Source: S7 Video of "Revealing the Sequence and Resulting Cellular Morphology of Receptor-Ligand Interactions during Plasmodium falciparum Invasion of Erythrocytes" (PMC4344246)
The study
The authors film live Plasmodium falciparum merozoites, the parasite stage that infects red blood cells (erythrocytes), meeting human erythrocytes in culture. They block individual parasite-host interactions and record merozoite contact, deformation of the erythrocyte (scored 0 to 3), invasion and echinocytosis (the erythrocyte turning stellate).

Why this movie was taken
It is one of the blocking conditions. Merozoites of the D10 PfM3' strain are filmed with a mouse monoclonal antibody (MEM-M6/6 in the text) against basigin, the erythrocyte receptor for the parasite protein PfRh5. Single brightfield panel at 37 °C, with no fluorescent marker; the erythrocytes lie as a settled layer. Caption: 2 frames per second, played at 2× real speed. The printed clock runs from 0.000 to 45.030 s. No scale is given. "Con" means contact; in the first video's key, "Def" is deformation (S, start; n, score), "Inv" invasion, "EC" echinocytosis. Arrows probably mark individual merozoites, but this caption does not say so.

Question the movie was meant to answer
With basigin blocked by antibody, what do merozoites do after touching an erythrocyte, and does the erythrocyte change shape?

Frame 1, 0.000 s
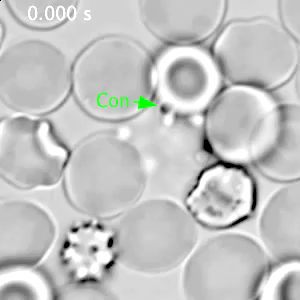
Merozoites, the short-lived invasive stage of *P. falciparum*, have just been freed among erythrocytes, and one is marked as touching a host cell. It is the small dark body at the edge of the cup-shaped erythrocyte, whose outline there is still smooth, so the host membrane shows no obvious wrapping yet. Several bright bodies of similar size nearby are probably sister merozoites at other focal depths, and their clustering suggests a schizont burst here recently, though the rupture is not shown.

From other work, a merozoite first attaches loosely, then uses EBA and Rh ligands plus its actomyosin motor to pull the host membrane around itself and bring its apex to bear. PfRh5 then binds basigin, a step linked to a calcium signal at the contact. AMA1 and RON2 next build the tight junction through which the parasite enters, and the host often crenates afterwards.

Here antibody covers basigin, so the test is whether contact and deformation survive while later steps fail. Most neighbouring erythrocytes are smooth, but one is already a spiky echinocyte and another is irregular and crenated. Their histories are unknown, so echinocytosis can be scored only in cells seen to change after contact.

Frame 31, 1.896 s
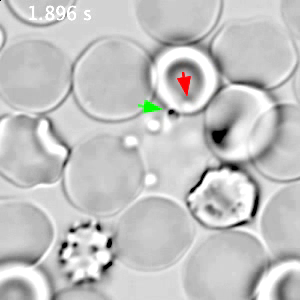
Basigin antibody has not stopped merozoites from attaching: the first marked merozoite keeps contact with the cup-shaped erythrocyte, shifting a short way along its rim, and a second is marked as touching the same cell at 1.422 s. This fits early adhesion through other ligands, upstream of PfRh5. The second parasite is a bright body just outside the rim until 1.422 s. By 1.896 s it is no longer outside, and a bright patch interrupts the cell's dimple there while the outline stays nearly round. It has probably slid over or under the rim, so the opened dimple may be the parasite itself as much as a first membrane response.

The adjoining erythrocyte changes more clearly. A dark spot appears inside its margin by 0.474 s, close to where a dark body had sat at its edge, and widens into a crease running across the cell within about 1.5 s. A merozoite is probably pulling and folding the membrane with its motor, but this site is unmarked. The cell could be buckling by itself, and the dark body could be pigment left by the burst schizont lying against it. A crease is not entry. The other small bright bodies, probably free merozoites, shift only slightly, consistent with drift.

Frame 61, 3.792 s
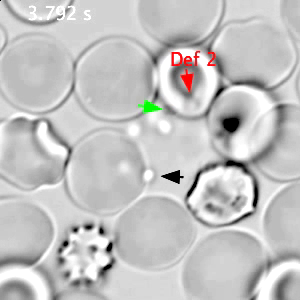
With basigin blocked, a merozoite can still strongly deform its host. The cup-shaped erythrocyte stays nearly round until 3.318 s, then within half a second its dimple tapers to a point toward the second contact and the whole cell lengthens that way. The authors score this 2, on their scale of 0 to 3. Such abrupt, directed pulling suggests the parasite's motor dragging on membrane held by EBA/Rh ligands, upstream of PfRh5-basigin, and makes simple tilt less likely. The first merozoite fades into the rim from 2.370 s and is hard to make out by 3.792 s; it may have moved over or under the cell, so this is not evidence of entry.

A third merozoite is marked in contact at 2.370 s, and its host stays smooth, so attachment alone need not trigger deformation.

In the adjoining erythrocyte, the crease gathers into a compact dark pit that moves inward. That could be sustained membrane pulling or the cell's own dimple turning; no parasite is resolved there.

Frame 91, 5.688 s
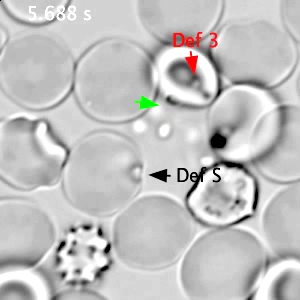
Erythrocyte deformation comes in pulses and reaches the top score despite blocked basigin. The cup-shaped cell first relaxes, its pointed dimple rounding up by 4.740 s, then within half a second is pulled in a new direction. By 5.688 s it is a teardrop with a crease running from dimple to corner, scored 3. Its elastic membrane skeleton probably restores the shape when pulling stops, and the merozoite then regrips or glides elsewhere. Known inhibitor work supports EBA/Rh ligands and the parasite motor as the source of such force, upstream of PfRh5-basigin. The rim by the first merozoite shows a short dark fold, but no entry.

The third merozoite's host responds before it is marked as deforming (Def S, 5.688 s). Its margin pinches beside the parasite at 4.266 s, 1.9 s after marked contact, and by 4.740 s the parasite lies about its own width inside the outline, where a small ring forms. The earlier smoothness was a short delay. Local wrapping, or a slide over the rim, would explain this better than entry in half a second. A blurred bright spot over this host fades by 5.688 s; it is probably another merozoite above or below it, and the membrane there stays smooth.

In the adjoining erythrocyte, the pit slides back to the margin. A travelling fold or a turning dimple would both fit.

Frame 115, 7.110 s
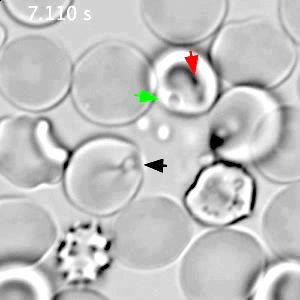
The third merozoite's host passes from a local pinch to a cell-wide response, so deformation without accessible basigin is not peculiar to one cell. The small ring moves slightly inward from the margin; a faint crease appears by 6.636 s, and by 7.110 s folds fan from the ring across the cell while the nearby edge flattens. Folds converging on one point suggest the merozoite grips there and its motor draws in surrounding membrane.

The cup-shaped erythrocyte holds its teardrop crease until 6.636 s, then relaxes within half a second, its outline rounding and its dimple opening into an arch. This second recoil fits a still-elastic membrane skeleton. At its rim, what I called a fold rounds into a small body, so it was probably at least partly the first merozoite. That body ends inside the outline, but the relaxing rim also moved outward past it. It more likely lies over or under the cell than within it.

The adjoining cell's pit becomes a wedge at the margin, still without a resolved parasite.

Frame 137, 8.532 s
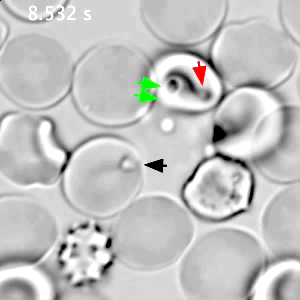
Both marked hosts keep cycling between strain and recoil, so access to basigin seems unnecessary for repeated strong deformation. The third merozoite's host reaches score 3 at 7.584 s, about 1.9 s after deformation was marked, with creases converging on the small body. These persist at 8.058 s, but within half a second most have smoothed, leaving the body near the margin and one faint crease. Its membrane skeleton probably sprang back as the pull weakened, while the merozoite stayed attached. No entry is marked.

The cup-shaped cell lengthens again, toward the second merozoite's mark. A ring-like body, probably that merozoite, sits there at the end of a twisted dimple. The first merozoite's ring seems to move from the rim to the dimple's other end, turning dark-centred. A second mark there may follow it or identify another parasite. Gliding or tilting could produce this; a dark centre alone does not show internalization.

The adjoining cell's pit rounds inward, then returns to a marginal wedge. A small bright body lies just outside, possibly a merozoite, but its role is unproven.

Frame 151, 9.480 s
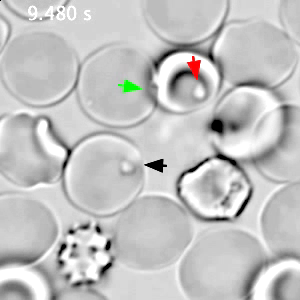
Both marked hosts recoil again, so these strong deformations remain reversible while basigin is blocked. The cup-shaped erythrocyte is still elongated at 9.006 s, but by 9.480 s it is nearly round with its dimple reopened. Its membrane skeleton probably restores this shape as the merozoites' grip or motor force weakens. The first merozoite's dark body moves from the dimple to the rim by 9.006 s; its mark then points to a faint body at the border with the neighbouring erythrocyte. If this is the same parasite, it was on the surface rather than internalized. The second merozoite stays within the dimple outline, now bright rather than ringed, though a focus shift could explain that.

The third merozoite's host loses its last crease, yet the small body stays put, so attachment outlasts pulling.

The adjoining cell's wedge rounds into a marginal pit with a second dark spot inward, still of unproven cause. The bright body outside it fades, as does a free one nearby, so defocus is likelier than entry.

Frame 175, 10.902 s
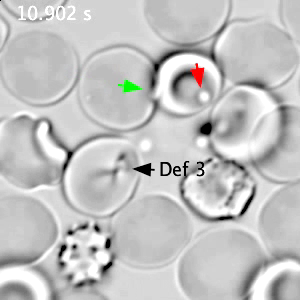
The third merozoite starts a second pull on its host, showing that recoil did not end its activity despite blocked basigin. The host is smooth at 9.480 s, creases beside the attached body by 9.954 s, then folds from that body to the nearby margin. By 10.902 s creases also reach inward and the authors again score 3. A motor that grips, slips and regrips through EBA/Rh ligands would explain this.

The first merozoite is marked as starting deformation at 10.428 s, where a small bright point bridges the cup-shaped cell and its neighbour. The dark gap between them returns by 10.902 s, so the response is brief and which membrane yields is unclear. The second merozoite shifts within the dimple toward the rim while that cell stays nearly round, so attachment continues without strong pulling.

The adjoining erythrocyte rounds up, leaving a compact dark body outside its margin. My "pit" was therefore probably, at least lately, a separate body: a merozoite or pigment-containing schizont residue. The bright body beside it reappears, supporting defocus over entry.

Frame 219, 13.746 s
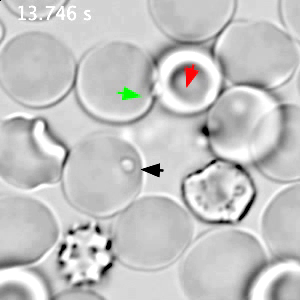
The first merozoite now strongly deforms a second erythrocyte, the neighbour of the cup-shaped cell. A compact dark body lies in the gap between them from 11.376 to 12.324 s; by 12.798 s the neighbour's margin is notched and creased there (Def 2), while the cup-shaped cell stays nearly round. This settles which membrane yields: mainly the neighbour's. It smooths by 13.272 s, leaving small bright points in the gap. If the marks follow one parasite, failure to enter has not stopped it from engaging another host.

The third merozoite's host relaxes by 11.376 s, is creased again until 12.798 s, then smooths within half a second, with the ring-like body still attached. Grip and motor force probably keep cycling without progressing to a tight junction.

The second merozoite slides from dimple to rim by 13.272 s without visible pulling, then cannot be resolved. Its mark moves to the dimple, so it may have passed over or under the cell; its disappearance does not show entry.

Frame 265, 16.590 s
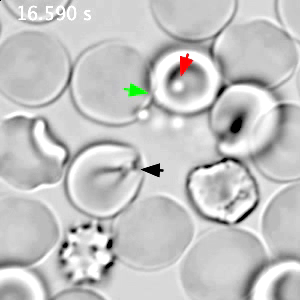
The third merozoite pulls again, and its host holds the strain longer than before. The host is still smooth at 14.220 s, but by 15.168 s sharp creases converge on the attached body (Def 3). They persist through 16.590 s without recoil. Sustained motor force on the EBA/Rh grip would explain this; with basigin blocked, a stronger pull still brings no visible entry.

A bright body emerges in the cup-shaped cell's dimple by 15.642 s and sharpens. If it is the second merozoite, its earlier loss was probably defocus; its host stays round.

In the adjoining erythrocyte, the dark body shifts from outside the margin to inside the outline by 15.168 s, then the margin clefts and the dark area stretches inward. Entry usually takes many seconds, so the membrane is more likely folding around or beneath it. The stretching revises my "separate body" reading: part of the darkness is probably a fold.

One of three free bright bodies, probably merozoites, reaches the edge of the first merozoite's new host, where a faint crease appears by 16.590 s, possibly a fresh contact.

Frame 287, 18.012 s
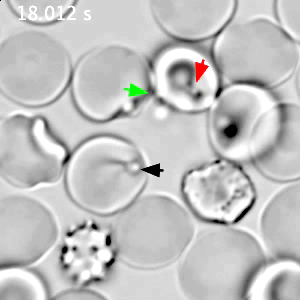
A probable fresh merozoite now deforms the first merozoite's new host, despite blocked basigin. The bright body reaching its edge earlier stays there as dark creases form on either side by 17.538 s; within half a second the margin flattens and folds around it. Membrane yielding around the body supports the fresh contact I suspected, though the first merozoite, marked at one end of the fold, could contribute. A faint lip of membrane lies beyond the body, which fits partial wrapping rather than entry.

The third merozoite's host holds its creases to 17.064 s, then only partly relaxes by 18.012 s, leaving one main crease ending at the attached ring-like body. The longest pull so far is weakening, but the membrane is not yet free.

The cup-shaped cell's dimple abruptly draws out toward a dark spot in the rim at 18.012 s, where the second merozoite's mark now points. That parasite probably moved and pulled, but a free body vanishing near that rim by 17.538 s is another candidate.

The adjoining erythrocyte's cleft closes by 17.064 s and its pit compacts, consistent with an unfolding membrane.

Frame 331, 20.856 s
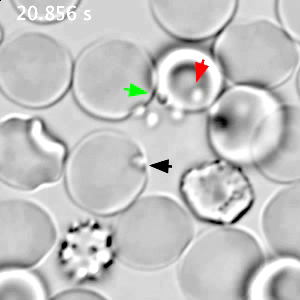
The cup-shaped erythrocyte reaches the top deformation score again (Def 3 at 18.486 s), so about 15 s after its first strong response a host without accessible basigin can still be pulled hard. Its dimple stretches into a hooked crease ending at a dark body in the rim, probably the second merozoite gripping there. The crease lasts to 19.434 s, then the dimple reopens by 20.382 s with a bright body inside. This is probably the parasite losing its pull, though bright bodies nearby at the rim make its identity uncertain.

The other marked hosts recoil too. The first merozoite's second host is still folded at 18.486 s but rounds up by 18.960 s, leaving the probable fresh merozoite just outside its smooth margin; partial wrapping was therefore reversible. The first merozoite is probably the compact dark body that then appears in the gap, against the cup-shaped cell's rim, without strongly deforming either cell.

The third merozoite's host, only partly relaxed, tightens again at 18.960 s before its creases fade by 20.382 s. Its strain therefore lasted over 5 s, yet it reversed without entry. The attached body ends closer to the margin, pinching it locally, as if the merozoite glided outward while keeping its grip.

In the adjoining erythrocyte, the pit blurs by 19.434 s and darkness reappears at the margin by 19.908 s. A shifting membrane dimple, or a pigment body leaving focus, fits better than a lodged parasite.

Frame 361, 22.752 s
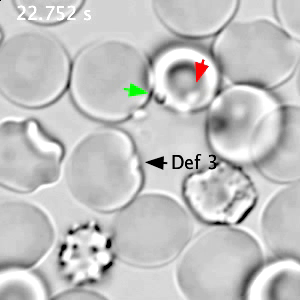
The third merozoite changes its grip and pulls again, so neither blocked basigin nor repeated failure to enter has ended its activity. Its host smooths as the parasite reaches the rim, where it stands out as a discrete bright body at 21.330 and 21.804 s. That exposed position argues against its having entered. By 22.278 s it lies inside the outline beside a new dark crease, and within another half second the whole flank flattens and folds along a bright lip (Def 3). Probably the merozoite glided along the rim, regripped through EBA/Rh ligands and drove its motor against a new patch of membrane.

The cup-shaped cell stays round while the probable second merozoite slides toward its rim and dims, suggesting attachment without strong pulling. The first merozoite's probable dark body stays in the gap. The fresh merozoite's host is only briefly creased at its margin. A free body fades to a faint ring away from any host, probably by defocus.

In the adjoining erythrocyte, the pit softens again, with no parasite resolved.

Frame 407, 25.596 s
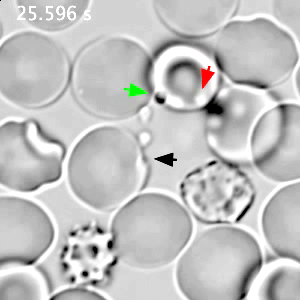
The third merozoite lets go of its strained patch, then pulls again, still without entering while basigin is blocked. Its host springs back by 23.700 s, exposing the parasite as a ring-like body outside the rim, where it stays to 24.648 s. The last Def 3 was therefore another reversible surface grip. By 25.122 s that body blends into an uneven margin, and by 25.596 s the flank flattens behind a bright lip, probably because its motor is again drawing membrane around it. The free body that had faded returns beside it at 23.226 s, supporting defocus; it deforms nothing visibly.

In the adjoining erythrocyte, the soft pit gives way at 24.174 s to a dark point where it meets the cup-shaped cell, which thickens into a dense fold. The second merozoite, marked nearby, could be pulling across the contact, but no parasite is clearly resolved there. The cup-shaped cell stays round, with the first merozoite's probable dark body still at its rim. A focus shift at 25.596 s exaggerates contrast, but the fold began earlier.

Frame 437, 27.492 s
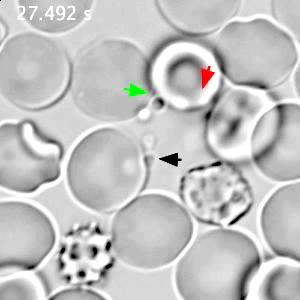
The third merozoite loses its hold on the strained membrane again, so with basigin blocked, pulling still ends in recoil rather than entry. Its host's bright lip shortens to a small bulge around the parasite by 26.544 s, and the flank is smooth by 27.018 s. At 27.492 s a faint body sits just outside the rounded margin, probably the same parasite still attached. It and the free body beside it fade together, which favours defocus. A blurred bright spot also emerges inside this host's outline from 27.018 s, about a quarter of the cell's width from the margin. The third merozoite is visible outside at the same time, so the spot is not that parasite entering. It is more likely another one above or below the cell.

In the adjoining erythrocyte, the dense fold against the cup-shaped cell shrinks steadily and is nearly gone by 27.018 s, then a dark slit appears mid-cell. The released membrane is probably settling back into a dimple, though a new crease or change of focus could look similar. Such reversibility argues against a lodged parasite.

The cup-shaped cell's dimple is drawn briefly to a point at 26.070 s, away from the second merozoite's mark, so the source is unclear. The first merozoite's probable body stays in the gap.

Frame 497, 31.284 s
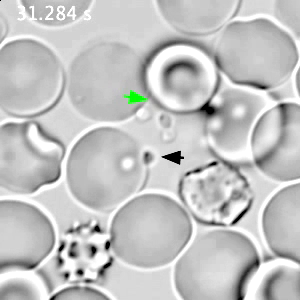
The first merozoite's probable dark body now appears to let go, so its adhesion without accessible basigin is not permanent. It sits at the cup-shaped cell's rim until 28.440 s, slides along it and dims, and by 31.284 s a ring-like body lies free in the medium beside another free body. Fading makes its identity uncertain, and a different body remains at the neighbour's margin near the mark.

The third merozoite keeps its hold. By 29.388 s it is a compact dark body on its host's rim, but at 31.284 s it stands outside a smooth, round margin. The bright spot within that host's outline sharpens, drifts up against the margin beside the parasite at 29.388 to 29.862 s, then moves inward again. The membrane shows no fold around it and both bodies stay distinct, which favours a merozoite lying over or under the cell rather than inside it. The host does not crenate.

In the adjoining erythrocyte, the slit vanishes by 28.440 s, so it was less a resting dimple than a passing fold. A dense point then returns against the cup-shaped cell and lasts from 28.914 s onward, flanked by small bright spots. Regripping by the second merozoite could explain this, but its mark is also gone by 28.914 s, and membrane bumps or other merozoites are equally possible.

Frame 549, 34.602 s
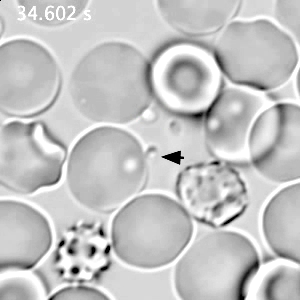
The first merozoite has detached, showing that adhesion without accessible basigin can be fully reversible. The authors mark "Detach" at 31.758 s on the ring-like body in the medium, which supports the identity I had only guessed. Detachment has not ended its attempts: it hovers beside the cup-shaped cell's rim, thins to a faint streak at 33.180 s, and at 33.654 s is a compact dark body against that rim, still marked. By 34.128 s it is loose in the medium again, so this second touch lasted a second at most and did not visibly deform the cell. In other work, the AMA1-RON2 tight junction commits a merozoite to its host (PMC11449297), so this release suggests no junction had formed.

The third merozoite remains at its host's smooth rim with little visible pulling. A free body drifts up and lies against it at 34.128 s, then cannot be resolved separately. The bright spot within that host's outline blurs beside the margin at 33.180 to 33.654 s and then moves inward.

In the adjoining erythrocyte, the dense point flattens into a wedge by 32.232 s and then spreads into a soft shadow along the cell contact, while the cup-shaped cell's dimple becomes more symmetrical. Local strain has probably relaxed. None of the contacted hosts has crenated so far.

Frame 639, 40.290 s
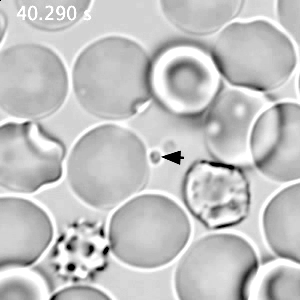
Merozoites facing blocked basigin still alternate between passive adhesion and pulling, with no visible entry. The probable fresh merozoite resumes pulling after a long quiet spell: its host's margin is smooth at 39.342 s but folded around the bright body at 39.816 s and deeply notched by 40.290 s. Lost grip therefore did not mean lost motor activity, probably still acting through EBA/Rh ligands.

The third merozoite's host yields briefly too. From 35.550 to 36.498 s its margin dents around a bright body lodged beside the parasite, then is smooth again by 36.972 s. Either that neighbour or the third merozoite could be pulling. The third merozoite itself stays outside, ring-like and slightly off the rim by 40.290 s.

The bright spot within that host's outline wanders inward to 36.498 s, then toward the far margin, blurs at 39.816 s and is no longer seen within the cell by 40.290 s. It travels about a third of the cell's width without deforming it, so a merozoite gliding or diffusing above or below the cell explains it better than entry. The detached first merozoite probably drifts nearby without re-engaging.

In the adjoining erythrocyte, a dense contact point is gone by 36.498 s, and a mid-cell fold seen at 38.394 s is gone within a second. These are brief, elastic strains. No contacted host has crenated.

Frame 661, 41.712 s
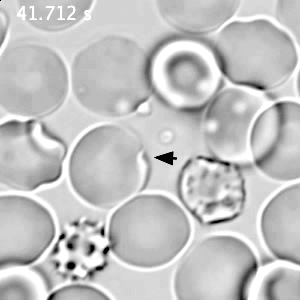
The third merozoite regrips its host after a long, nearly quiet spell. It is still a ring-like body just outside the smooth rim at 40.764 s, but by 41.238 s a small bright body sits inside the outline beside a sharp dark crease. By 41.712 s the flank has folded into a long bright lip. Such a fast, local change, after many similar ones, points to renewed motor pulling that draws membrane around the parasite rather than entry. The neighbouring free body stays in the medium, so it probably is not the one pulling.

The probable fresh merozoite's host does the opposite: its deep notch flattens by 41.238 s, leaving the bright body exposed outside the margin, another elastic recoil.

A second bright spot appears in the gap between these two hosts at 41.238 s, then lies within the outline of the fresh merozoite's host at 41.712 s. It emerges where the spot that wandered over the third merozoite's host had been heading, so it is probably the same merozoite passing from cell to cell. If so, it never entered either one. Neither membrane deforms under it.

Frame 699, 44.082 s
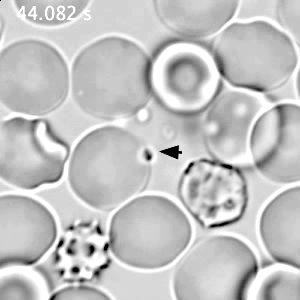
The third merozoite's host recoils once more, so even this late pull, which the authors score 2 at 42.186 s, does not lead to visible entry while basigin is blocked. The bright lip thins and is gone by 42.660 s. The parasite stays as a dark, ring-like body on the now smooth rim, then becomes a compact dark body by 44.082 s. It holds that place for about 1.4 s without moving inward, so it is probably attached but not pulling strongly. Its darkening could reflect reorientation on the membrane or a focus change.

The probable fresh merozoite flattens into a streak along its host's margin at 42.660 s, then rounds up within half a second beside a smooth edge. That looks like another brief grip and release. The second bright spot on that host moves back to the margin and by 44.082 s probably lies in the gap to the next cell, supporting a surface position rather than internalization. Neither host has crenated.

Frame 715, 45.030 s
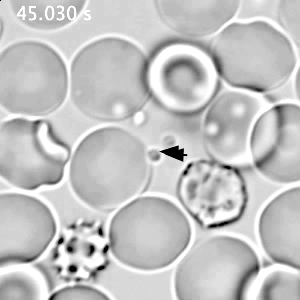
The third merozoite ends the movie on the outside of its host, almost 43 s after contact was marked, having deformed it repeatedly without entering. Over this interval the compact dark body becomes a rounder, paler one and shifts outward by less than its own width, resting just beyond a smooth rim. It is probably still attached but no longer pulling, though a turn on the membrane or a focus shift could explain the paling. In the same study's unblocked movie of this strain, two merozoites are marked as invading within about 15 s of contact and a third after nearly 40 s, so this one has already had longer than any of them.

The probable fresh merozoite also stays outside its host's smooth margin. The second bright spot there slides from the margin back inside the outline within a second, again without any membrane response, so it more likely lies over or under the cell than inside it.

No contacted host has crenated, but in the unblocked movie crenation began about 40 s after contact, so this is weak evidence. Attachment, strong deformation and regripping thus persist with basigin blocked, while entry is not seen. That fits PfRh5-basigin acting after deformation and before junction formation, as does other work in which merozoites lacking PfRh5 go through repeated rounds of deformation without invading (PMC9712106).

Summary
A *P. falciparum* merozoite adheres to an erythrocyte, probably through EBA/Rh ligands, and its motor can drag the host membrane while the membrane skeleton resists and recoils. In other work, PfRh5-basigin binding then leads on to the AMA1-RON2 junction and entry. Here, antibody blocks basigin.

Three merozoites are marked in contact by 2.370 s. The cup-shaped erythrocyte is deformed by 3.792 s (score 2), reaches score 3 by 5.688 s, is nearly round again by 9.480 s, and scores 3 once more at 18.486 s. The first merozoite then probably strains a neighbouring cell (score 2, 12.798 s), is marked as detached at 31.758 s and touches the cup-shaped cell again briefly at 33.654 s. The third merozoite's host is pinched from 4.266 s, is marked as deforming at 5.688 s and reaches score 3 at 7.584 s. It goes through about six bouts of strain and recoil before 27 s; the longest runs from 14.694 s to about 20 s, with a partial slackening at 18.012 s. After a nearly quiet spell, a late bout scores 2 at 42.186 s. At 45.030 s this merozoite lies just outside a smooth rim. No marked host visibly admits a parasite or crenates.

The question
The movie answers it partly. With basigin blocked, merozoites still attach and the erythrocyte clearly changes shape, up to the top score (5.688, 7.584, 10.902, 15.168, 18.486 and 22.752 s). These changes reverse (9.480, 20.382, 42.660 s), and the best-followed parasite is still outside its host at 45.030 s, almost 43 s after contact. One merozoite detaches (31.758 s). In the same study's unblocked movie of this strain, three marked merozoites invade about 10 to 40 s after contact. This fits PfRh5-basigin acting after deformation and before junction formation. Other work agrees: merozoites lacking PfRh5 deform as strongly as invading ones, for longer in total and in repeated rounds, without invading (PMC9712106).

The movie alone cannot show that the block caused the failure. It follows few merozoites for 45 s, and in the unblocked movie crenation began about 40 s after contact, so its absence here means little. The block may also be incomplete: in other work the same antibody reduced invasion to about 23% of untreated (PMC11449297). The second merozoite's mark ends by 28.914 s, so its fate is unknown, and other parasites were lost by defocus. The unmarked adjoining erythrocyte remains unresolved; its moving dark body could be a membrane fold or schizont pigment. The molecules themselves are not visible.

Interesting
1. The third merozoite pulls in bouts, then revives after roughly 14 s broken only by a brief dent beside it at 35.550 to 36.498 s. Without the anchor that PfRh5-basigin is thought to provide, motor and adhesion may keep cycling, as proposed for merozoites lacking PfRh5 (PMC9712106). I am confident of the bouts, less so of the cause. Calcium imaging in the merozoite, with and without the antibody, plus low-dose cytochalasin D, would test this.

2. The first merozoite probably engages two erythrocytes before detaching, then touches one again. Failed invasion may leave enough ligand for another try. I am moderately sure, since its identity rests on the marks through defocus. Labelled merozoites tracked in three dimensions, with antibody washed out after detachment, would show whether they can still invade.

3. A bright spot wanders within the outline of the third merozoite's host from 27.018 s, blurs at its far margin by 39.816 s, and a similar spot crosses to the neighbouring cell by 41.712 s. It is probably one merozoite moving over or under both cells, which warns against reading a spot inside an outline as entry. The spots in the adjoining erythrocyte at 31.284 and 45.030 s may be similar, but one of them stays in nearly the same place from about 7 s on, so firm attachment, a membrane bump or, less likely, internalization remain open. Confocal imaging with membrane and parasite labels, followed for several minutes, would separate these.

